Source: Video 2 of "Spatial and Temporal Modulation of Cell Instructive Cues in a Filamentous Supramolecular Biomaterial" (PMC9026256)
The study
The authors make a synthetic hydrogel from small squaramide-based molecules that assemble into filaments. Some carry a 1,2-dithiolane group, so that UV light can cross-link the gel, and some carry the cell-adhesive peptide RGD. Cells cannot digest this gel with proteases. The authors culture cells on or inside it and test how UV treatment of the gel affects them.

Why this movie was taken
It belongs to the 3D culture experiments with Hs578T cells, a human, highly invasive breast cancer line, expressing mCherry-LifeAct, which labels F-actin; the magenta signal is presumably this marker. The cells are embedded in the gel (SQ/10SQ-DT/10SQ-RGD, 4.0 mM), which received 5 min of UV (375 nm, about 10 mW/cm²), apparently at the start of culture. A companion movie shows gel without UV. Single panel, time-lapse microscopy, 0–24 h according to the caption. No clock or scale bar is visible in the frames supplied; frame interval and pixel size are not given.

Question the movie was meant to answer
What do the shape, protrusions and position of cells inside the UV-treated gel do over time?

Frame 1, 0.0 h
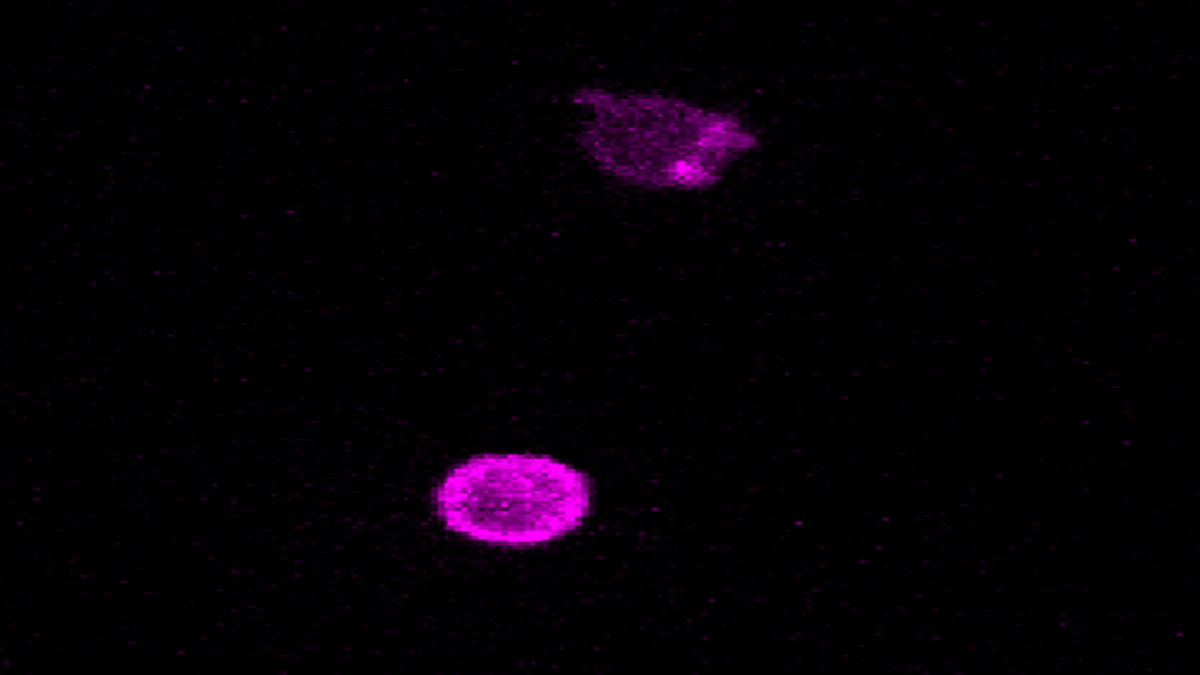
Two Hs578T breast cancer cells sit in a synthetic gel of squaramide filaments, far enough apart that each meets only matrix. Both carry LifeAct, which binds F-actin, so the signal shows where each cell keeps its actin skeleton. In other 3D matrices, such mesenchymal cells polymerise actin to push out protrusions, grip the matrix through integrins (here RGD would be the ligand) and pull with actomyosin. Proteases cannot open a path in this gel, so spreading or moving depends on pushing filaments aside or on the filament network rearranging. UV-driven dithiolane cross-linking should restrict that rearrangement, and the movie tests how far the cells can still change shape and travel.

At the start, the brighter cell is unspread: F-actin forms a continuous cortical shell around a dimmer interior, with no protrusions. That is typical of a cell under cortical tension that has not yet engaged its surroundings, as expected soon after encapsulation. Its slightly oval outline may reflect image stretching rather than polarity. The dimmer cell is already irregular, with short pointed corners and F-actin concentrated at one end, probably early protrusion or local contraction. Its weaker signal could mean lower LifeAct expression or a position partly out of focus.

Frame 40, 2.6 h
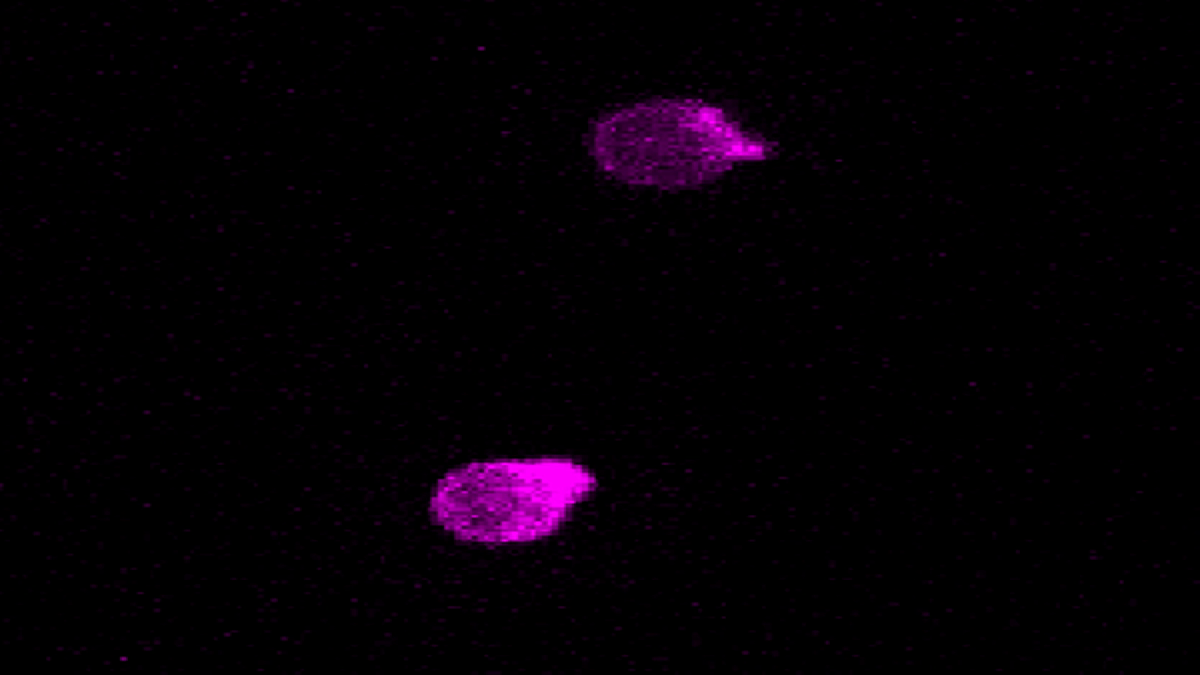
Both cells now concentrate F-actin at one pole, though they get there differently. The brighter cell keeps a continuous, nearly even cortical shell until 2.4 h, then breaks symmetry within one imaging interval of about 12 min: LifeAct signal piles up on one side as the cell bulges into a blunt, actin-filled lobe. Such a sudden switch probably reflects local Rho-family GTPase signalling that drives actin assembly or contraction there. A bleb that has already refilled with actin is an alternative the sampling cannot exclude.

The dimmer cell loses its rear corner by 0.6 h and its front point soon after, while a side protrusion extends and then withdraws by about 1.4 h. This leaves a rounded body with an actin-rich cap, from which a single narrow spike projects at 2.4–2.6 h. The earlier corners were therefore short-lived protrusions, perhaps probes that failed to gain lasting grip. Neither cell body has clearly travelled, so polarity has appeared without net migration, consistent with a confining gel.

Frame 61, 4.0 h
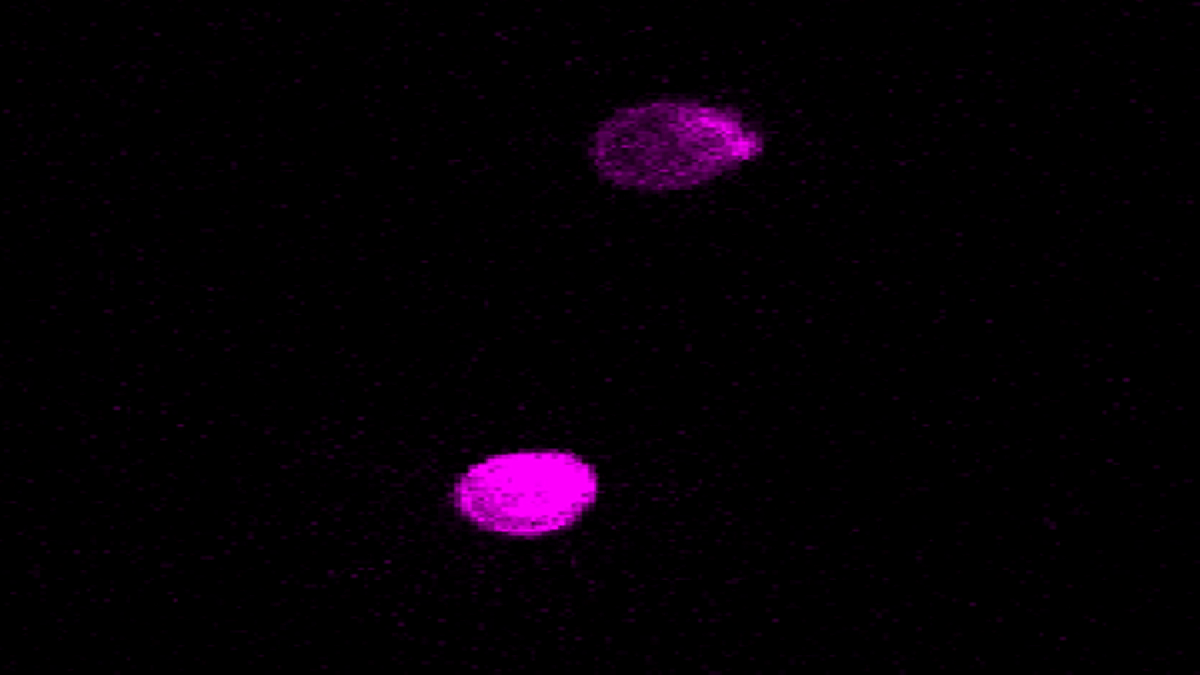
The brighter cell absorbs its lobe by drawing itself up toward it, not by advancing. From 2.6 to 3.8 h the actin-rich lobe widens at its base until it merges with the front half of the body, while its leading edge stays put. The rear edge creeps forward, so the cell rounds up again by 4.0 h. Actomyosin contraction probably pulls the rear in while the gel blocks, or RGD adhesion holds, the front. The centre shifts only slightly, about a tenth of a cell diameter.

Signal spreads back from the lobe from about 3.4 h and nearly fills the cell by 4.0 h, suggesting F-actin is no longer confined to one pole, but saturation and a shift in focus could exaggerate this. The lobe's survival for over an hour weakens the single-bleb explanation, since blebs typically retract rapidly once actin and myosin return; a large, stable leader bleb, as some confined cancer cells form (PMC8253594), remains possible.

The dimmer cell keeps its spike in the same place until 3.8 h, then shortens it to a nub. This protrusion lasted longer than its earlier ones, yet the body has not followed it.

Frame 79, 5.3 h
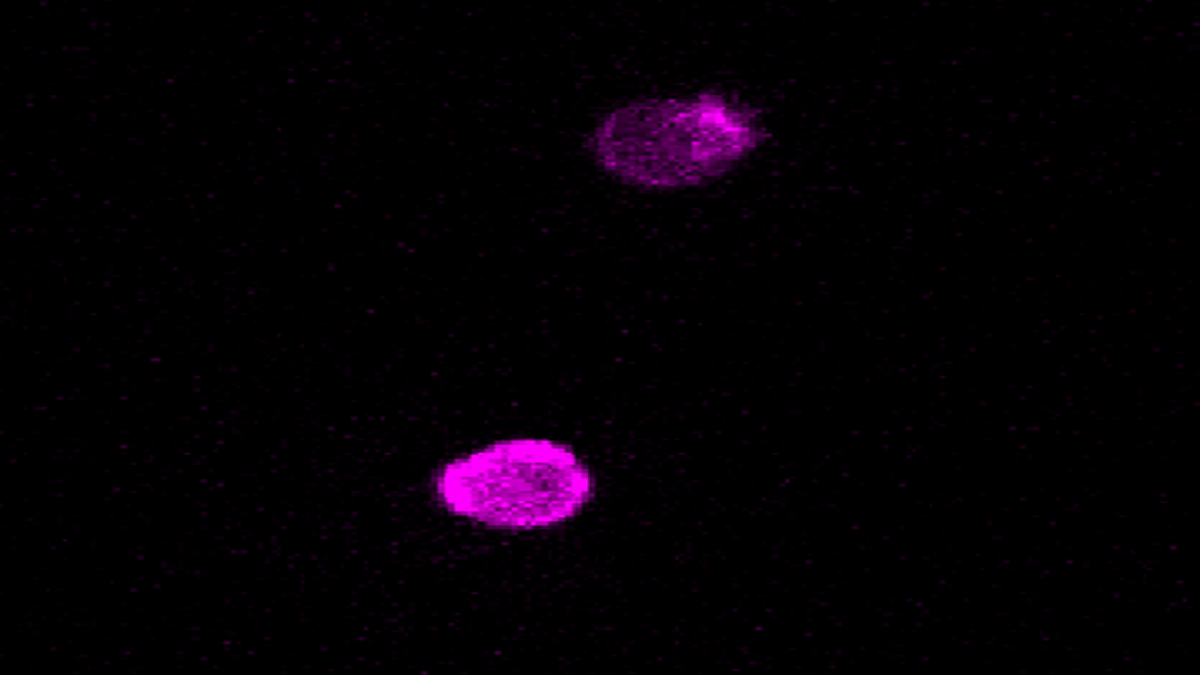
The brighter cell returns to a cortical F-actin shell and then begins to favour a new pole. Its interior dims first at the end away from the densest actin, by 4.4 h, and a shell surrounds most of the cell by 4.9 h. So the whole-cell signal at 4.0 h was transient, either a brief spread of F-actin as the lobe was absorbed or a passing shift in focus. From 5.1 h the LifeAct signal thickens at the end that had been dimmer at 4.4 h, and by 5.3 h that end bulges slightly. Polarity seems to be reversing, probably because the first front won no lasting grip or path and its actin was recycled, though this bulge is still small.

The dimmer cell keeps its actin-rich pole but changes how it uses it. The nub fades, and by 5.3 h F-actin gathers on one shoulder with several short, fine projections, possibly filopodia. Neither body has travelled appreciably, so actin turnover continues without migration.

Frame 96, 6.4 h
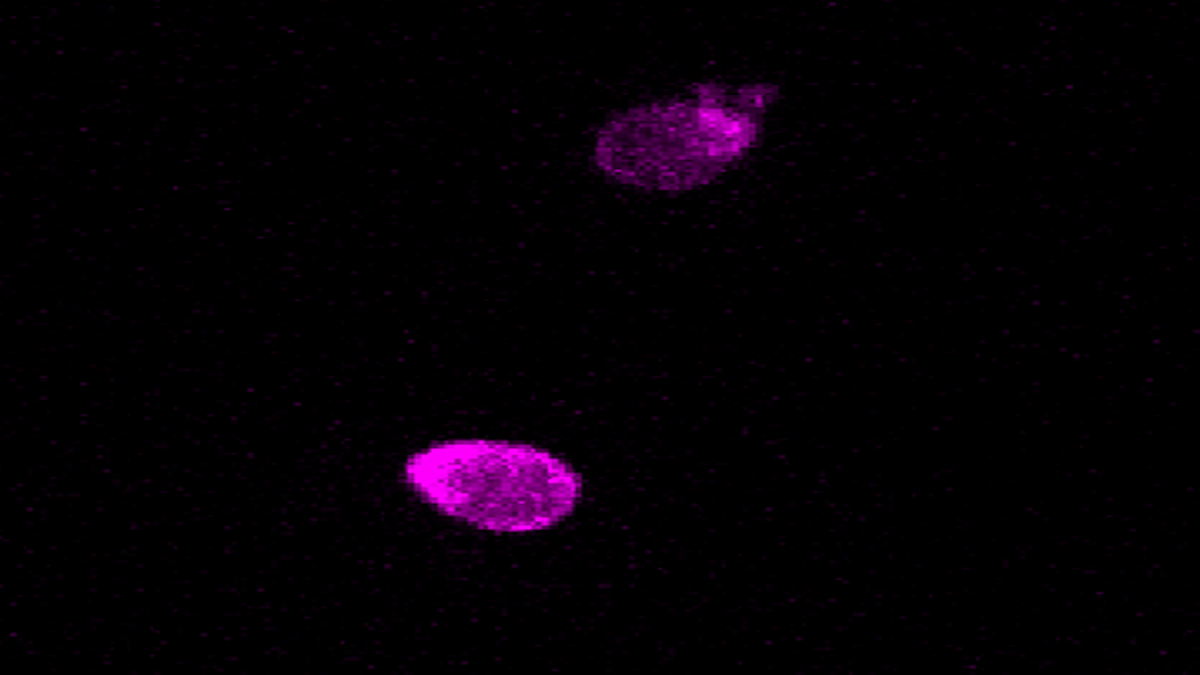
The brighter cell commits to its new pole, confirming the polarity reversal suspected at 5.3 h. F-actin gathers into a blunt lobe that advances mostly before 5.8 h, then slows. By 6.2 h it forms a dense cap over a rounder, dimmer body, whose interior probably includes the nucleus. By 6.4 h the lobe has broadened into a tapered front. The rear retreats only slightly toward it, so the cell mainly elongates, by roughly 15%. Actin assembly, or contraction-driven pressure, probably pushes the front into the gel, while the bulky body and nucleus lag in a tight pocket. The base is widening as it did in the first lobe, so this advance could still be reabsorbed.

The dimmer cell replaces its fine projections with two small, weakly labelled extensions from the actin-rich shoulder, the outer one knob-like on a narrow neck. It persists from about 5.7 h, which favours a probing protrusion over a single brief bleb, though repeated blebbing remains possible. Its body stays put.

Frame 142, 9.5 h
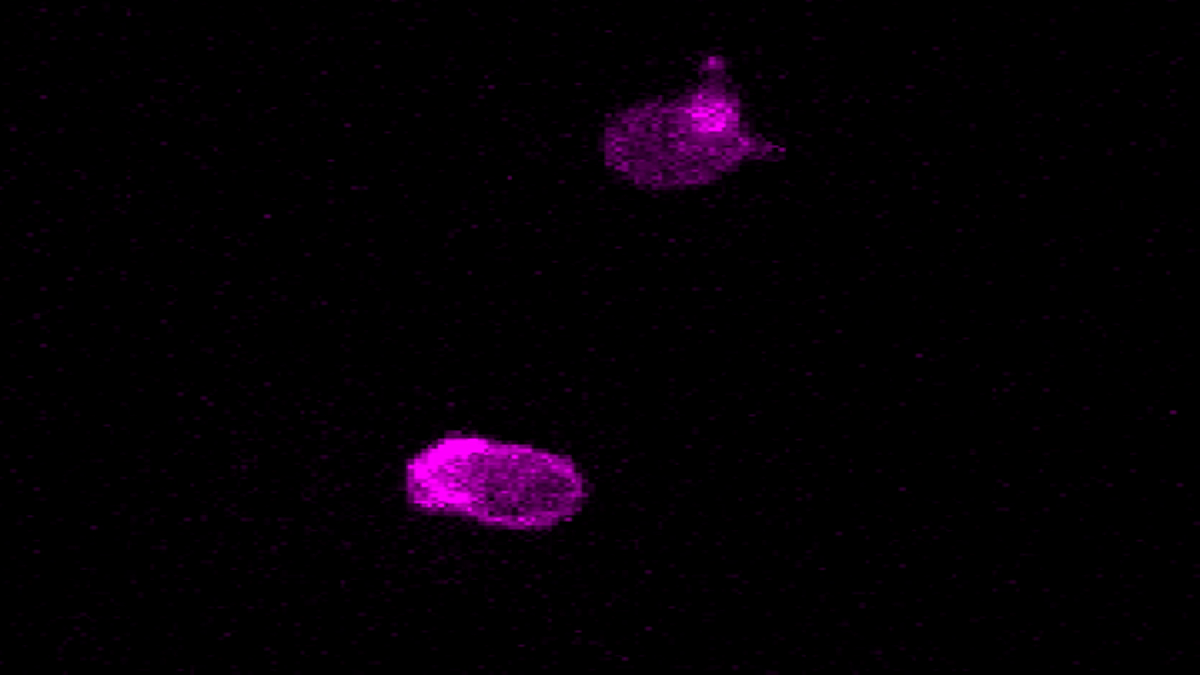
The brighter cell now holds its second front instead of reabsorbing it, yet gains almost no ground. The F-actin cap stays at the same pole throughout, broadening from a taper into a blunt end by 6.9 h. The cell lengthens by a further 5–10% until about 7.1 h, holds that length to about 8 h, then shortens slightly; by 9.5 h the front has slipped back to where it was at 6.4 h. So polarity is stable while translocation is stalled, probably because the front pushes or pulls on gel that neither yields nor opens a path for the bulky body. From about 8.3 h to 9.5 h an indentation marks where the lobe meets the rounder body, with F-actin along one flank and in an arc beside it. This could be contractile actin at a constriction, but the image cannot show myosin.

The dimmer cell keeps probing from its actin-rich shoulder: its knobbed extension shortens to a stub by 7.4–8.0 h, a broader one emerges by 8.5 h, and by 9.5 h two divergent processes project, one narrow with a bright tip above a dense F-actin focus, the other a pointed side spike. The repeated withdrawal suggests weak or brief grip; the body has barely moved.

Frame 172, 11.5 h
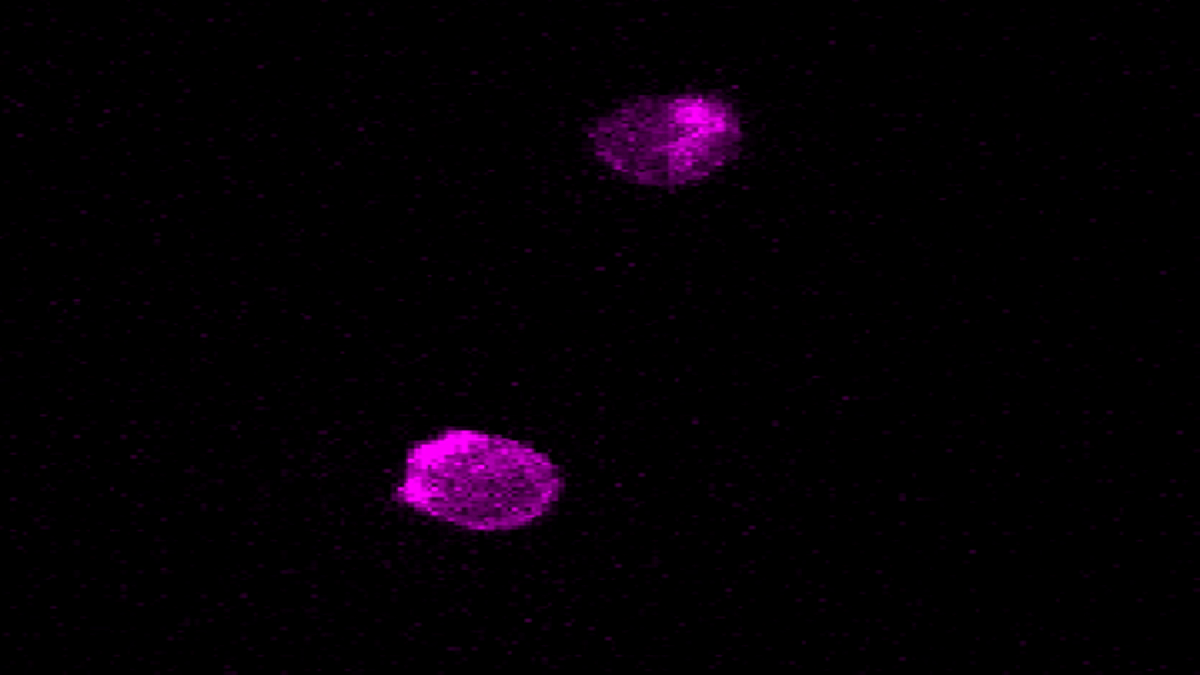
Both cells now withdraw their protrusions yet keep their polarity, so losing a front need not erase the actin asymmetry behind it. The brighter cell finally reabsorbs its second lobe, as it did its first. Its indentation smooths out by 9.8 h and its rear draws in, fastest at first, shortening the cell by roughly a tenth while the front stays nearly fixed. Actomyosin contraction or elastic recoil probably pulls the rear in. F-actin remains a thick cortical crescent at the same pole, with small pointed bumps that come and go. The indentation's quick loss weakens the idea of a lasting constriction between lobe and body.

The dimmer cell loses its bright-tipped process by 9.8 h and its side spike by 10.2 h; a small nub at 11.2 h is gone by 11.5 h. Its shoulder focus survives and, from about 10.9 h, stretches inward across the body, perhaps as actin bundles, although compression exaggerates the band's straight edge. Neither cell has gained ground.

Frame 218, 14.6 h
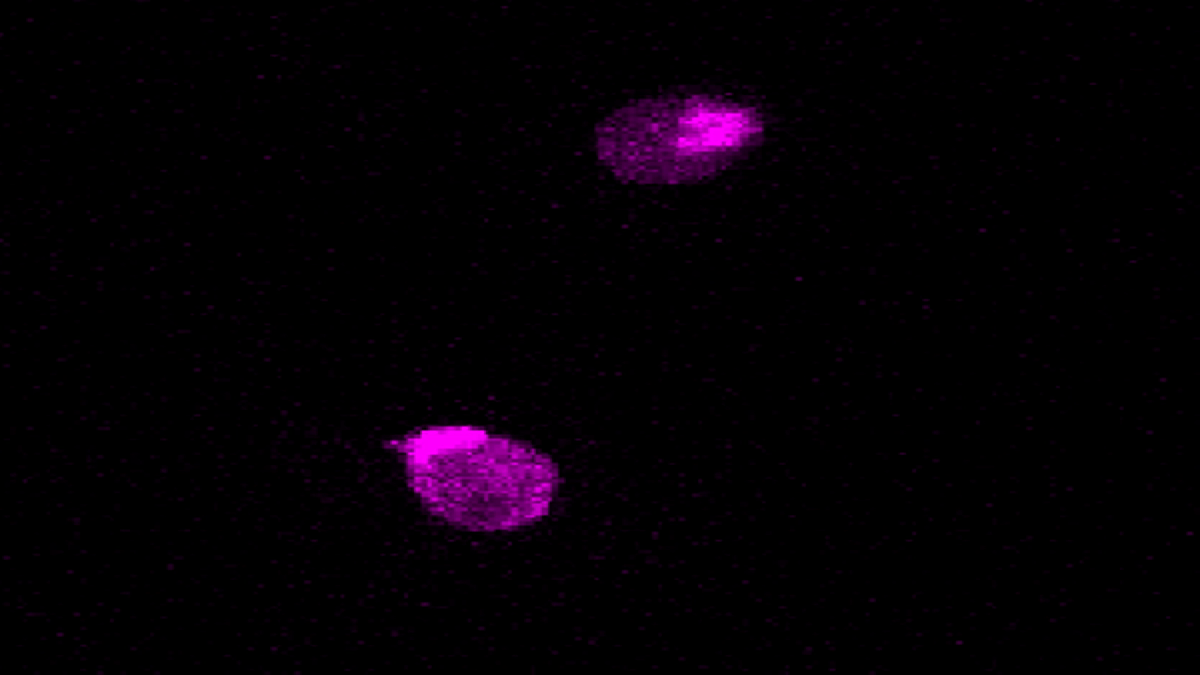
Both cells gather F-actin into more compact foci and send out new protrusions from them, but neither body travels. The brighter cell redistributes actin within its existing front: the broad crescent loses its lower flank, mostly between 13.1 and 14.1 h, leaving a dense cap on one shoulder. Meanwhile the body narrows and lengthens by about a tenth toward the cap, its long axis steady from about 12 h, so local disassembly with cortical flow or new assembly at the cap explains the shift better than a turning cell. A small point at the cap's inner edge at 13.6 h is followed by an isolated speck just beyond it by 14.0 h, perhaps a protrusion tip whose neck is too faint to see, or a shed fragment. By 14.6 h a short spike projects from the cap's outer edge instead.

The dimmer cell probes from both ends of its inward F-actin band: a nub grows on the far flank from 12.1 to 13.7 h while short spikes come and go at the shoulder. This fits a band that braces or pulls on opposite protrusions, though its contractility is a guess. Both withdraw by about 14.1 h as the band condenses into one dense focus. The actin-rich end then broadens into a short taper by 14.6 h, lengthening the cell by under a tenth with its rear nearly fixed.

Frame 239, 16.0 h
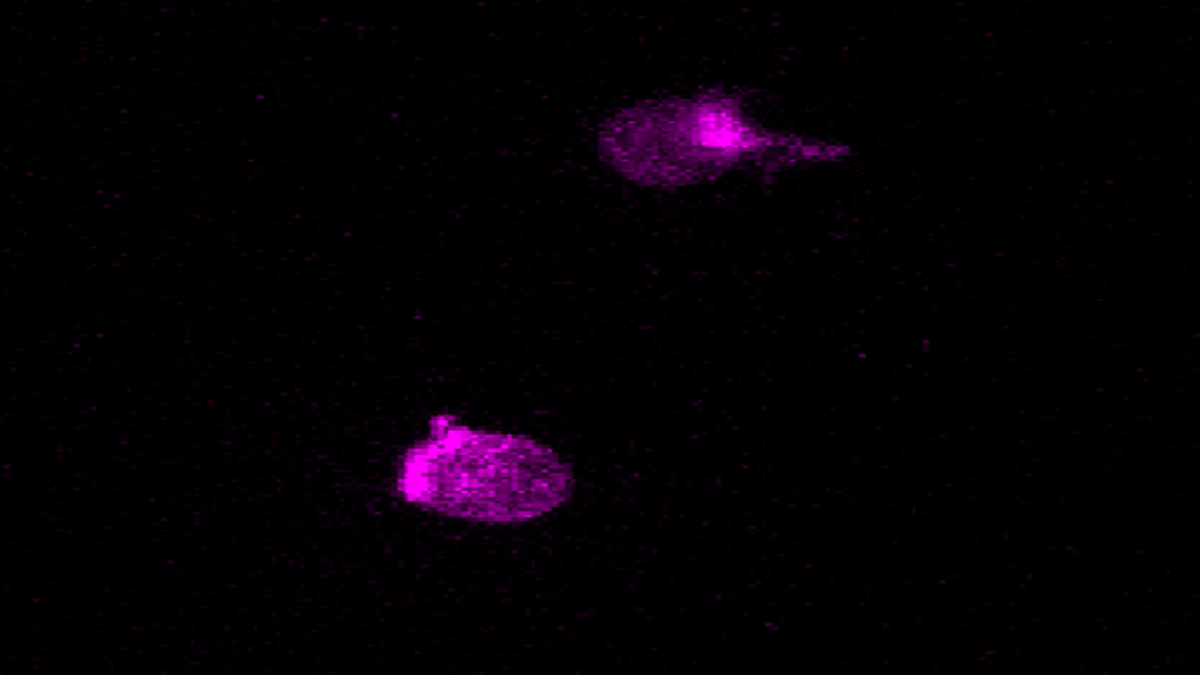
The dimmer cell now sends its longest protrusion so far into the gel, while its body stays behind. A fine process emerges from the taper by 14.8 h, lengthens gradually, grows fastest between 15.3 and 15.7 h, and then pauses at a little over half a body diameter to 16.0 h. F-actin condenses into a tight focus at its base, perhaps supplying or anchoring actin in the process; contraction there is also possible. The rear barely moves, so a slender extension can thread between or push aside filaments that still hold back the bulky body. Its growth over more than an hour favours sustained actin-driven extension over a bleb, but not necessarily firm grip.

The brighter cell shifts F-actin from its shoulder toward the adjoining end of the body, which it wraps from 14.8 h. Its long axis swings the same way by roughly 20 degrees, first abruptly and then slowly, without lengthening or net travel, so the cell probably turns in its pocket or remodels its cortex around it. Its original spike shrinks, a lower one at 15.1–15.4 h is gone by 15.6 h, and a knob emerges from the old shoulder by 16.0 h, so probing sites keep changing within one polarised region.

